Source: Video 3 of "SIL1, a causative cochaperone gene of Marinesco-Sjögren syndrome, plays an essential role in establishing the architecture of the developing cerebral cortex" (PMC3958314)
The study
SIL1 is a cochaperone of the ER chaperone HSPA5, and its gene is mutated in Marinesco-Sjögren syndrome. The authors introduce plasmids into progenitor cells of the mouse cortex by in utero electroporation at E14, and test what SIL1 does in newborn cortical neurons.

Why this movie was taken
It belongs to a set of live recordings comparing control neurons (empty pSUPER vector) with SIL1-knockdown neurons (pSUPER-mSIL1#1). This one is most likely a control cell, filmed around the upper intermediate zone and cortical plate; a knockdown cell cannot be excluded. Electroporated cells express EGFP (green), which fills the whole cell and shows its shape. Coronal slices, 200 µm thick, were prepared at E16 and imaged by confocal microscopy every 15 min for about 24 h, with focal planes merged (about 50 µm depth). Single narrow panel; a white arrowhead marks the cell to follow. No clock or scale bar is visible.

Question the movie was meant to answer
How do the shape and position of the marked neuron change over time?

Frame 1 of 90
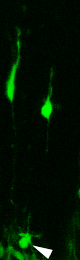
Newborn projection neurons in the embryonic mouse cortex are caught here at two stages of their journey from the germinal zone toward the pia. In other studies of this cortex, such neurons pause in the intermediate zone as multipolar cells, extending and retracting neurites, and start an axon there. They then select one pia-directed leading process, become bipolar and climb along radial glial fibres, trailing the axon (PMC4231986); a dilation forms in the leading process, the centrosome enters it and the nucleus follows (PMC8353494). SIL1 releases ADP from HSPA5 so that the chaperone can let go of its client proteins, and depleting it in cortical progenitors has been reported to alter neuronal shape, slow migration and slow axon growth (PMC7913895). Whether this cell is a control or a knockdown is not established.

The marked neuron still looks multipolar: cytoplasmic EGFP fills a rounded soma bearing several short neurites, some pointing sideways, and one thin process toward the pia that could become its leading process. It sits at the edge of a crowd of labelled cells, probably in the upper intermediate zone. Two neurons ahead of it are already bipolar, with a thick pia-directed leading process and a thin trailing process, probably the nascent axon. Whether any of them is advancing cannot be told from one frame.

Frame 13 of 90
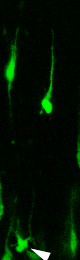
The marked neuron is still in its multipolar phase, about three hours on if each frame is one 15-min time point. Its soma has hardly moved, but its neurites are being remodelled: the sideways pair has given way to several processes angled toward the pia, and the longest thin one extends, shortens and extends again. Such trial growth probably reflects unstable actin and microtubules before one neurite is stabilised as the leading process; no choice is evident yet.

The two bipolar neurons show that extension and soma movement can be separated in time. One greatly lengthens its leading process, whose tip overshoots and falls back, while its soma stays nearly still and its trailing process fades from view, perhaps retracting or leaving the imaged depth. The other moves its soma pia-ward by most of a cell length while its leading tip first falls back and then regrows to near its old level, so the process ends shorter; its anchorage was probably not continuous.

A dim, slender cell also crosses the field sideways ahead of the marked neuron, thin process first, covering several cell lengths in about 45 minutes. This is far faster than the climbers and is probably tangential migration by another cell type or at another depth. Climbing neighbours suggest the slice supports migration, so the marked cell's pause probably reflects its stage.

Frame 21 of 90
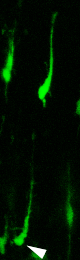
The marked neuron is now leaving the multipolar phase: over about two hours it commits to one pia-directed neurite, the longest thin process it already had. That process lengthens first, then thickens from its base, while short neurites persist around the soma. Only towards the end are most of these lost and the soma tapers into the new leading process, leaving one thin side branch near its base. Growth before pruning suggests the winning neurite is stabilised, probably by microtubules and membrane delivery, before its rivals are withdrawn. The soma has barely advanced, so polarisation precedes its translocation.

The neuron ahead that had been lengthening its process now moves its soma: the base of the process swells, then the cell body bends and squeezes into it, leaving a short trailing process. This resembles the dilation that precedes nuclear movement in other migrating neurons, probably centrosome-led with actomyosin pushing from behind. Its tip still extends. The other upper neuron has stalled, its leading tip now frayed into short branches.

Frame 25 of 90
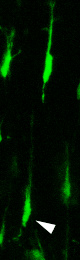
The marked neuron has completed the switch to bipolar shape and begun its climb. Over about an hour its soma leaves its resting place and moves into the leading process, straightening from a bent bulb into a spindle. The side branch makes this clear: it starts ahead of the soma, stays roughly where it is while the cell body slides past, ends up at the rear and is then lost. The leading tip extends at first and then roughly holds while the soma keeps coming, as expected if the nucleus is drawn into an anchored process. Behind, the cell leaves a thin, beaded process reaching back to its old site, perhaps a nascent axon or only a retraction fibre.

Two bipolar neighbours also advance; the upper one draws out its trailing process as its soma leaves that end behind. The stalled neuron creeps forward only slightly and grows a new side branch, so whole-slice drift cannot explain the movement.

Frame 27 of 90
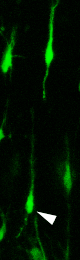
The marked neuron is finishing one step of its climb: over about half an hour its rear catches up while the front of the soma gains little. The cell body shortens from a spindle into a compact teardrop with a blunt rear, after first narrowing to a small tail. Rear actomyosin contraction would produce this shape, but EGFP shows neither myosin nor the nucleus. The leading process stays long and brightens near the soma, perhaps from cytoplasm squeezed forward. The beaded trailing process lengthens because its far end stays put as the soma leaves.

The upper bipolar neuron does the same more strongly: its soma advances and rounds up, its trailing process is drawn out from a nearly fixed end, and its leading tip forks. The bipolar neighbour beside the marked cell also climbs, while the stalled neuron mainly extends and partly withdraws its side branch. From below, another cell's thin process reaches pia-ward to just behind the marked neuron, probably a follower's leading process.

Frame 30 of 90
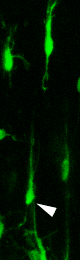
The marked neuron keeps climbing, but more slowly: over about 45 minutes its soma gains roughly half a cell length, with little added at the end. Meanwhile its front broadens into a thickened leading-process base, which probably prepares the next step by making room for the nucleus, though EGFP cannot show nucleus or centrosome. The far end of the beaded trailing process, fixed until now, shifts pia-ward as the strand thins. That suggests its anchorage is giving way, favouring a retraction fibre over a growing axon.

The follower's process now passes alongside the marked soma, with a faint strand continuing beside its leading process, while its own base thickens. Both cells may be using the same radial glial fibre, which is unlabelled.

The two bipolar neighbours also advance, and the upper one's trailing end, now hooked, follows its soma. The stalled neuron stays put and lengthens its side branch; a cell at the edge loses its pia-directed process from view while extending one sideways. Not every neuron here is in a climbing phase.

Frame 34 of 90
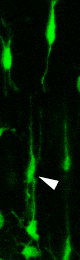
The marked neuron makes its clearest step yet, in the order expected of saltatory migration. Its soma holds almost still for about half an hour while the leading process reaches farther toward the pia. The soma then jumps about one cell length within roughly 15 minutes, and slows again while the leading tip holds. Just before the jump, the rear pinches into a small knob; as the soma leaves, the knob stays behind on a thinning tail. This fits a front-anchored pull with rear contraction, leaving cytoplasm or membrane briefly attached behind, though EGFP cannot show the forces.

The follower's soma now comes into view and climbs behind it, shedding most of its early side processes. The strand beside the marked leading process keeps extending as the marked soma slides past its base, so it is probably the follower's leading process on a shared route.

The upper bipolar neuron advances, drawing out a trailing process whose end now holds. The stalled neuron instead loses its side branch and grows two rearward processes.

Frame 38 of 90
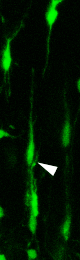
The marked neuron takes another step, but extension and soma movement now overlap. Its soma first compacts as the rear closes up. The leading process then shoots toward the pia by more than a cell length in about half an hour. The soma stretches back into a spindle and moves up behind it, gaining about two-thirds of its length over the hour. The tip falls back a little at the end, while the soma keeps advancing. So tip growth and soma pulling are probably separately controlled.

The follower behaves differently: its soma squeezes into its thickened leading process while the strand beside the marked cell, which had been extending, shortens. It may be reeling in its tip as it climbs, although a thin strand could also leave the imaged depth. The body is two-lobed by the end, possibly because another cell has come up behind.

The upper bipolar neuron rounds up and retracts its trailing end. The stalled neuron replaces its frayed front with one oblique process, perhaps repolarising, without moving.

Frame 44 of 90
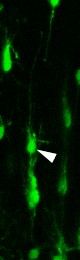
The marked neuron has paused its climb while still exploring ahead. Over about an hour and a half its soma gains only a small fraction of its length and compacts from a spindle to a stubby body, whereas the leading process lengthens greatly toward the pia and thins. Midway, a tuft of short branches sprouts at its base and grows, and later a sideways branch appears beside the soma. This resembles a temporary loosening of polarity, probably through local actin protrusion, although some branches may belong to the follower's tip alongside.

The pause is not slice-wide. The lower bipolar neighbour first stretches its front, then jumps nearly a soma length within about 15 minutes; the one ahead climbs more gradually. The follower's two-lobed mass compacts from behind, drawing out a thin trailing process, and closes on the marked cell, so crowding on a shared route is possible but unproven.

The upper bipolar neuron climbs on, its trailing end now following. The stalled neuron loses its rearward processes and remodels its front into short branches.

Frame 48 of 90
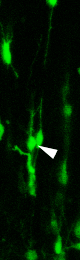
The marked neuron remains paused while a follower draws level with it, so the shared route is not blocked. The follower first gathers its soma behind the marked cell, its leading process already running alongside. Within about 15 minutes its soma jumps nearly two cell lengths along that process and stops beside the marked soma, trailing a thin strand. The mass behind shrinks but remains, confirming that it held more than one cell. The sideways branch beside the marked soma disappears before the jump, and the follower's process stands where it was, so that branch and part of the tuft were probably the follower's. The marked cell's own leading process thickens near the soma, perhaps preparing another step.

A remaining follower grows a thick branch that turns sideways below the marked soma, perhaps exploring around the crowded path.

The upper bipolar neuron extends its rear process well back, with a hooked tip, while its soma stays nearly still, then withdraws part of it. Such active growth favours a nascent axon. The stalled neuron loses its front side branch, grows a rear process and shifts slightly pia-ward, perhaps regaining bipolarity.

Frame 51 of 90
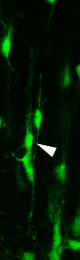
The two neurons that sat side by side now part, and the follower takes the lead. It first compacts and stretches forward, then its soma jumps nearly a cell length within about 15 minutes, drawing out a thin trailing process as its tip extends. The marked neuron keeps its soma almost still; the arrowhead lay between the two somata while they touched, but stays with the one left behind. One neuron can therefore pass another on this route, probably because each grips its own stretch of substrate.

The cell behind converts its bent front into a route: its rear closes up, cytoplasm gathers at the bend, the sideways branch thins, and a trailing process lengthens behind. Probably it is moving its soma into the dilated base.

The farther bipolar neighbour shows the two-step mechanism best: a swelling ahead of its soma receives the cell body within about half an hour. The lower one pauses. The stalled neuron creeps pia-ward. The upper neuron, leaving view, loses most of its visible trailing process, which weakens the axon reading unless that process left the imaged depth.

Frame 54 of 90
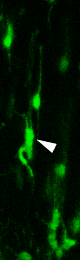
The front neuron climbs away while the marked neuron stays behind, so the pair separates fully. The front soma advances about one cell length in 45 minutes, more than half of it in the first 15, and rounds up before becoming a teardrop; its tip grows even farther, so the leading process lengthens during the move. The marked neuron, still at the arrowhead, remains paused.

The cell behind closes on the marked neuron. Its cytoplasm flows forward into a column about one and a half somata long, probably two cell bodies pressed together, since two leading processes leave its front. A thick hook remains at its side while the tail shortens or fades. The hook may be the follower's bent rear, or another slender cell; merged focal planes hide which. Close packing again does not show that it blocks migration.

The farther bipolar neighbour keeps climbing, the lower one still pauses, and the stalled neuron creeps.

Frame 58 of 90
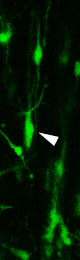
The hook proves to be a separate neuron, which now leaves the crowded route by branching. Within about 15 minutes its body gathers below the column and sends out a sideways process while keeping a thin link to the column. The new process lengthens and thickens, cytoplasm fills the branch point, and the soma then moves into it as the link disappears, leaving a bulb-tipped tail. Choosing one branch and withdrawing the other probably reflects selective anchorage and nuclear pulling.

The neuron at the arrowhead still hardly advances. Its column shortens from the rear into a spindle, so one or two bodies remain possible, while a long oblique branch grows from its leading-process base, probably renewed exploration.

The front neuron climbs over two soma lengths in an hour, fastest in the first 15 minutes. Its tip extends first and then holds, so its leading process shortens as the soma catches up.

Near the pia-ward edge, a process probably belonging to the departed upper neuron grows rearward, again favouring an axon.

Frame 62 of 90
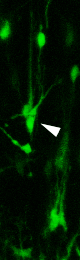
The crowded column at the arrowhead resolves into separate bodies, supporting the earlier guess of two cells. Over about an hour its rear draws in while its front barely advances, and it ends as lobes at the bases of two diverging processes with a teardrop body behind. One lobe sits under the straight leading process, which thickens; the other joins the oblique branch, which shortens, then regrows. Cytoplasm, and probably a nucleus, is being drawn forward in each cell, although merged planes hide which lobe belongs to the marked neuron. A sideways neurite also grows from the front and then shortens, so exploration continues.

The branching neuron's departure partly reverses: its soma slips back toward the column by about its own width, while its sideways process stays out and swells ahead of it. Polarity and nuclear movement are probably not yet firmly coupled.

The front neuron gains most of a soma length, the larger part in the first 15 minutes, then slows and rounds up. The paired cells below draw in their rears beneath parallel leading processes, while the deepest cell sprouts several neurites.

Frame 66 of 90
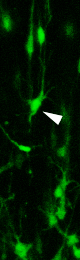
The crowded pair finally separates. The cell under the straight leading process leaves and climbs about three soma lengths in an hour, including more than one in the first 15 minutes, and nearly draws level with the front neuron. Its dilated base had already received the cell body, so it was probably primed to go.

The arrowhead follows the cell left behind, which now begins its own step. Cytoplasm fills the base of its oblique process, the notch between swelling and teardrop disappears, and the soma moves into that space, fastest near the end, drawing out a thin, bent tail. The lobe on the oblique branch was therefore probably this cell's pre-nuclear dilation. Of the fork ahead, the pia-directed arm persists and brightens while the oblique arm shortens, so polarity is probably consolidating, although short side branches remain.

The branching neuron moves its soma partly into the sideways swelling, recoupling the two. Below, the pair resolves into three bodies; the foremost jumps, then stalls and sprouts branches.

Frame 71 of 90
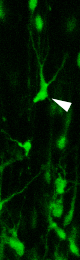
The marked neuron continues its step, shifting its cell body slowly into the dilated process base over about 75 minutes. The soma first straightens and its bent tail fades. Cytoplasm then gathers at the branch point while the rear narrows to a blunt stub, so it gains less than one soma length. Rear contraction probably helps, but EGFP cannot show it.

Polarity has not consolidated as I suggested: the oblique arm regrows, lengthening and thickening strongly in the last half hour, and the straight process carries several fine distal branches. Competing protrusions may slow the climb, although both could explore without stopping the nucleus. Ahead, an unbranched neighbour climbs about two soma lengths and overtakes its companion, so the local tissue still supports rapid migration.

The sideways neuron does not follow through either: its soma rounds up in place and grows a rearward neurite as its leading process thins. Below it, another neuron extends a long oblique process pia-ward, while the crowded group's front cell stays stalled.

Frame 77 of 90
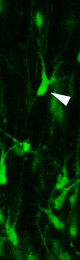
The marked neuron ends its step and remodels its front. Over the first 30 to 45 minutes, its bent rear stub draws in and the soma compacts, gaining only about a third of its length before nearly stopping; a thin trailing process remains. The oblique arm does not become the new route: it frays into fine branches, then shortens to a thick stub whose swollen tip bears weak sideways twigs. The straight process also loses much of its distal branching from view. This probably reflects renewed pruning in favour of the straight arm. Branching as a neuron settles is an alternative, but the shrinkage argues against it for now.

The surrounding tissue remains permissive: two dimmer neurons, probably at another depth, climb from well below to just behind the marked cell.

The sideways neuron still does not travel, forming and losing short neurites. Near it, a neuron arriving from outside the field, probably the owner of the long oblique process, shows pia-directed processes after that one withdraws, suggesting reorientation.

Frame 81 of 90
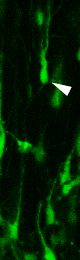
The marked neuron resolves its competing protrusions and resumes its climb, which supports pruning over settling. For about 30 minutes its soma barely moves while the oblique stub thins and the straight process thickens. One pia-directed arm of the fork beyond extends past the neuron ahead. The stub then vanishes, and the soma straightens into a spindle and advances fastest in the last 15 minutes, by about a third of its length. Withdrawn membrane and cytoplasm probably feed the favoured route, which then admits the nucleus. The distal fork persists, so branching itself does not stop movement. The faint oblique haze left behind is probably the dim neighbour climbing alongside.

Below, another neuron repeats the sequence quickly: it replaces a sideways front with a pia-directed process, bends at the junction, then slips its soma into the new base within about 15 minutes, leaving a small rear nub. The neuron at the edge loses its side branch and climbs about a soma length, whereas the sideways neuron stays put.

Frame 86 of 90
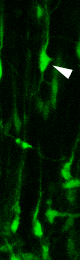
The marked neuron completes another step and settles into a pause. Its soma advances about half a length, nearly all in the first half hour, then holds and shortens from a spindle into a diamond with a new pointed side protrusion. As the soma leaves, it draws out a trailing shaft from a nearly fixed fork with one oblique and one short branch. Lasting anchorage suggests an axon, though a tethered retraction fibre remains possible. A thin side filament also persists on the leading process, so the pause again coincides with lateral exploration.

The slice still permits fast migration: the edge neuron climbs nearly three soma lengths over 75 minutes. The sideways neuron instead uses its time for outgrowth. Its soma stays put and becomes slender while a long, thin neurite extends in about 45 minutes, briefly tipped by a swelling like a growth cone. Below, one neuron sends its tip far pia-ward before its soma follows, whereas its neighbour shortens its pia-directed process and grows a strong sideways one, showing that bipolar polarity is reversible.

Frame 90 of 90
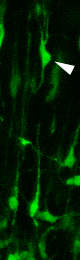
The marked neuron ends the recording paused but still preparing its front. Over about an hour its soma hardly advances, while the leading-process base thickens and splits into two pia-directed arms, so renewed branching again accompanies the pause. Behind, the short side branches disappear and one smooth, curved process remains with its far end nearly fixed, which strengthens the axon reading.

Two lower neurons give the clearest view of two-step movement. Each first swells ahead of its soma, then empties the old cell body into that swelling, leaving a small nub or tail; one also extends its tip throughout. The nucleus probably follows a leading dilation here. A dim neighbour climbs about two soma lengths, whereas the sideways neuron retracts its rear lobe but keeps its long neurite and stays put.

Overall, the marked cell became bipolar and climbed in steps separated by exploratory pauses. Its repeatedly branched front is not what the matching recording of another marked neuron shows: that cell kept one largely unbranched leading process and had stopped near the top of its field by about 17 h. Altered shape and slowed migration are reported after SIL1 depletion (PMC7913895), so a knockdown cell is a real alternative to a control; one cell cannot decide.

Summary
Newborn cortical neurons turn a changing set of neurites into one pia-directed leading process, then move the soma into it. In other studies, a dilation forms ahead of the soma, the centrosome enters it and the nucleus follows (PMC8353494), along radial glia; EGFP here shows only cell shape. Assuming 15 min per frame, the marked neuron stayed multipolar for about 3–4 h, committed to one thin process by about 5 h (frame 21) and began climbing by 6 h (frame 25). It then moved in steps, including about one soma length within 15 min near 8 h (frame 34). From about 9.5 to 15 h it progressed at roughly a third of its earlier rate, in a long exploratory pause within a crowded group, while one neuron passed it, and a second went ahead by about 16 h. It separated and stepped forward at 15–17.5 h, pruned a competing arm by 20 h (frame 81), climbed again, and ended paused with a forked front at about 22 h. Neighbours also extended, swelled ahead of the soma, jumped, stalled or turned sideways, each on its own schedule.

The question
The marked neuron changed from a rounded multipolar cell (frame 1) to a bipolar climber (frames 21–30), later branched at its front (frames 58–77), pruned back to a main pia-directed process (frame 81), and ended with a diamond-shaped soma, forked leading process and curved trailing process (frame 90). Its soma travelled roughly a dozen soma lengths toward the pia, in steps separated by pauses. The movie answers the question largely but not completely: crowding around frames 44–62 makes identity partly dependent on the arrowhead, and speed in micrometres cannot be given without a scale bar. The treatment stays open. In the matching recording of the same format, the marked neuron keeps one largely unbranched process and has stopped near the top of its field by about 17 h. The branched front here differs from that, and SIL1 depletion is reported to alter shape and delay migration (PMC7913895), so this cell should not be taken as a control; nor does it show a SIL1 effect by itself.

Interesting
First, the marked neuron's pauses tended to coincide with branching at its front (frames 58–77, 86–90), and pruning of the oblique arm preceded renewed climbing (frame 81). Branches may compete for cytoskeleton or adhesion; in Cdk5-deficient cortex, branched leading processes are read as failure to stabilise a single one (PMC4231986). Confidence is moderate to low, because the final fork persisted during movement. Laser removal of single branches, with microtubule and actin reporters, would test it.

Second, the marked neuron was passed on an apparently shared route without lasting obstruction, clearly once (frames 48–54) and probably again (frames 62–66), so close spacing may not limit migration. Confidence is moderate for the first passing, lower for the second, whose identity rests on the arrowhead, and low for a shared fibre. Sparse two-colour labelling with marked radial glia and full z-stacks would test these points.

Third, polarity looked reversible: a neuron left the crowded column along a sideways branch, then stayed put and grew a long neurite (frames 58–90). It could be a reorienting projection neuron or an early axon. Confidence is high for the shape change and low for its meaning. Centrosome and axon reporters, with fate markers after imaging, would distinguish these.

